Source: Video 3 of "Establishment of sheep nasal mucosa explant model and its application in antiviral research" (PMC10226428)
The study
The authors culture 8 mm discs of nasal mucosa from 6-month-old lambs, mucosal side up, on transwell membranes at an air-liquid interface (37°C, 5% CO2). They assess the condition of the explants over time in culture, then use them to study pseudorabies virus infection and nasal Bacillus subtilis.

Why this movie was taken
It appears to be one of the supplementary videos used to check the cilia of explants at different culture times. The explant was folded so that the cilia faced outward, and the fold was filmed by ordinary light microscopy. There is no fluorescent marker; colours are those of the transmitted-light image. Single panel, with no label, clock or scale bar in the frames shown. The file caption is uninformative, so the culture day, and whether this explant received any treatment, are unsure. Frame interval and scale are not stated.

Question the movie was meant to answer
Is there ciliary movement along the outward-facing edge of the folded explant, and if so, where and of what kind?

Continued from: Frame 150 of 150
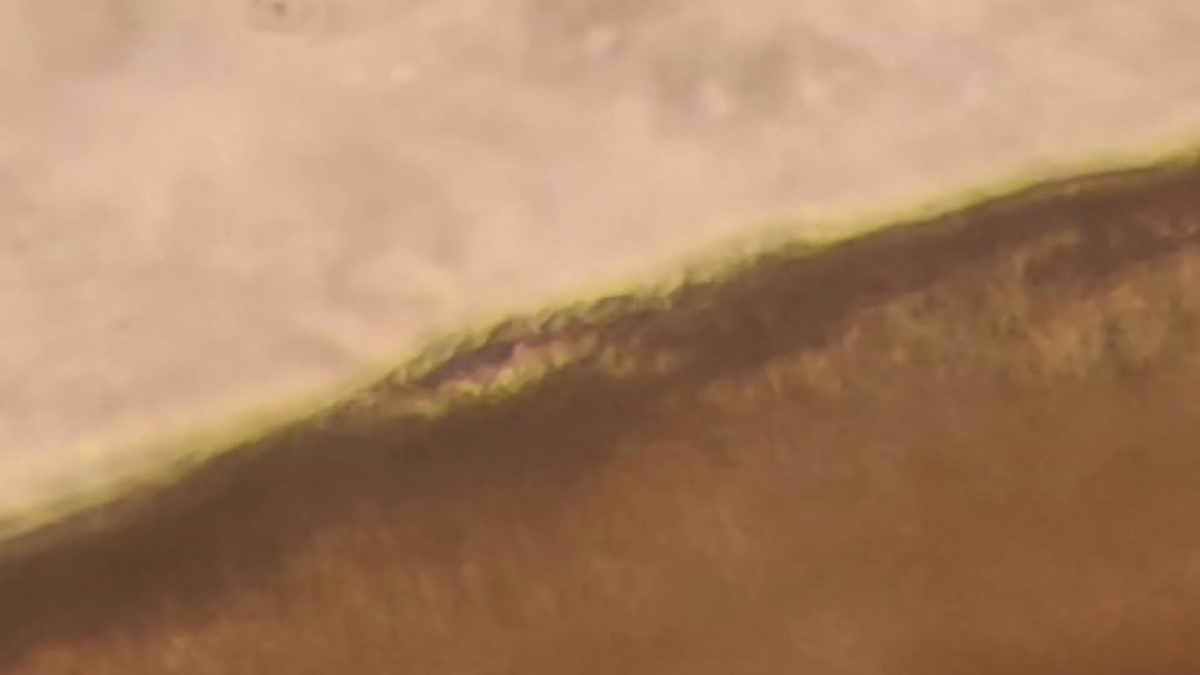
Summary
Multiciliated cells of nasal epithelium normally clear mucus with dynein-driven strokes, made effective by shared polarity and phase coupling. In this folded lamb explant, tufts in the middle of the fold and in an adjoining stretch repeatedly stand apart at a slant and flatten into a low layer, while the epithelium beneath largely keeps its shape. Both stretches are active from the first frames to frame 150, with little change in strength, so the ciliary motors are very probably powered throughout. Tufts in different postures lie side by side, so phases differ, but no metachronal wave can be followed.

From about frame 41, bodies in the fluid travel along the border in the direction the cilia lean: a large blurred body and a pale particle first, sharp particles close to the cilia at about frames 99 to 113, then another large body and a distant particle to the end. None travels the opposite way; one distant speck only wavers. The sharp particles near the cilia move fastest, as surface-driven flow would, but differing focal planes leave a background current possible. The frame interval is not stated, so absolute speeds and times are unknown.

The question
The movie answers partly. Ciliary movement is very probably present in the middle of the fold and the adjoining stretch: tufts separate, flatten and separate again between frames 1 and 150. Small shifts of focus and field contribute, but do not explain neighbouring tufts changing differently above stable tissue. The motion is repeated bending about anchored bases, with a shared lean and mixed phases. Tuft posture in one frame does not predict the next, so the beat is not resolved by this sampling; ovine tracheal cilia beat at about 13 Hz at 38 °C (PMC7966670), fast enough for this to happen in ordinary video. Frequency, power-stroke direction and wave direction cannot be determined. The smooth border toward both ends changes only about half as much as the tufted stretches and shows no resolvable beating, which does not prove that cilia there are absent or still. Particle movement supports directional flow, not mucus clearance.

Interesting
1. Visible beating is confined to two neighbouring stretches from start to end. The smooth border could have lost cilia, carry immotile ones or hide them out of focus. I am confident of the visible pattern, but unsure of its cause. High-speed focal series, then acetylated-tubulin staining of the same fold, would separate these possibilities.

2. Everything that clearly travels in the fluid moves in the direction the cilia lean, and sharp particles near the cilia move about 1.6 times as fast as distant ones. This could mean that tissue polarity survives culture and drives flow. Confidence is high for the shared direction, moderate for the match with the lean, and low to moderate for ciliary causation. Three other movies of the paper also show bodies moving along the border, and in the same image direction, so a common background current must be excluded. Tracking beads at several heights, before and after reversibly stopping the cilia, and mapping basal-foot orientation would test it.

3. Flattened tufts at times arch over a pale gap (near frames 58, 62 and 96). They might be passing through a recovery posture, or be held briefly at their tips by mucus. The arch disappears within a frame (58 to 59, 96 to 97), which favours a phase of the stroke over lasting adhesion. The posture is moderately clear, its meaning speculative. High-speed imaging before and after gentle mucus removal, with a labelled mucin-binding lectin, could distinguish these.

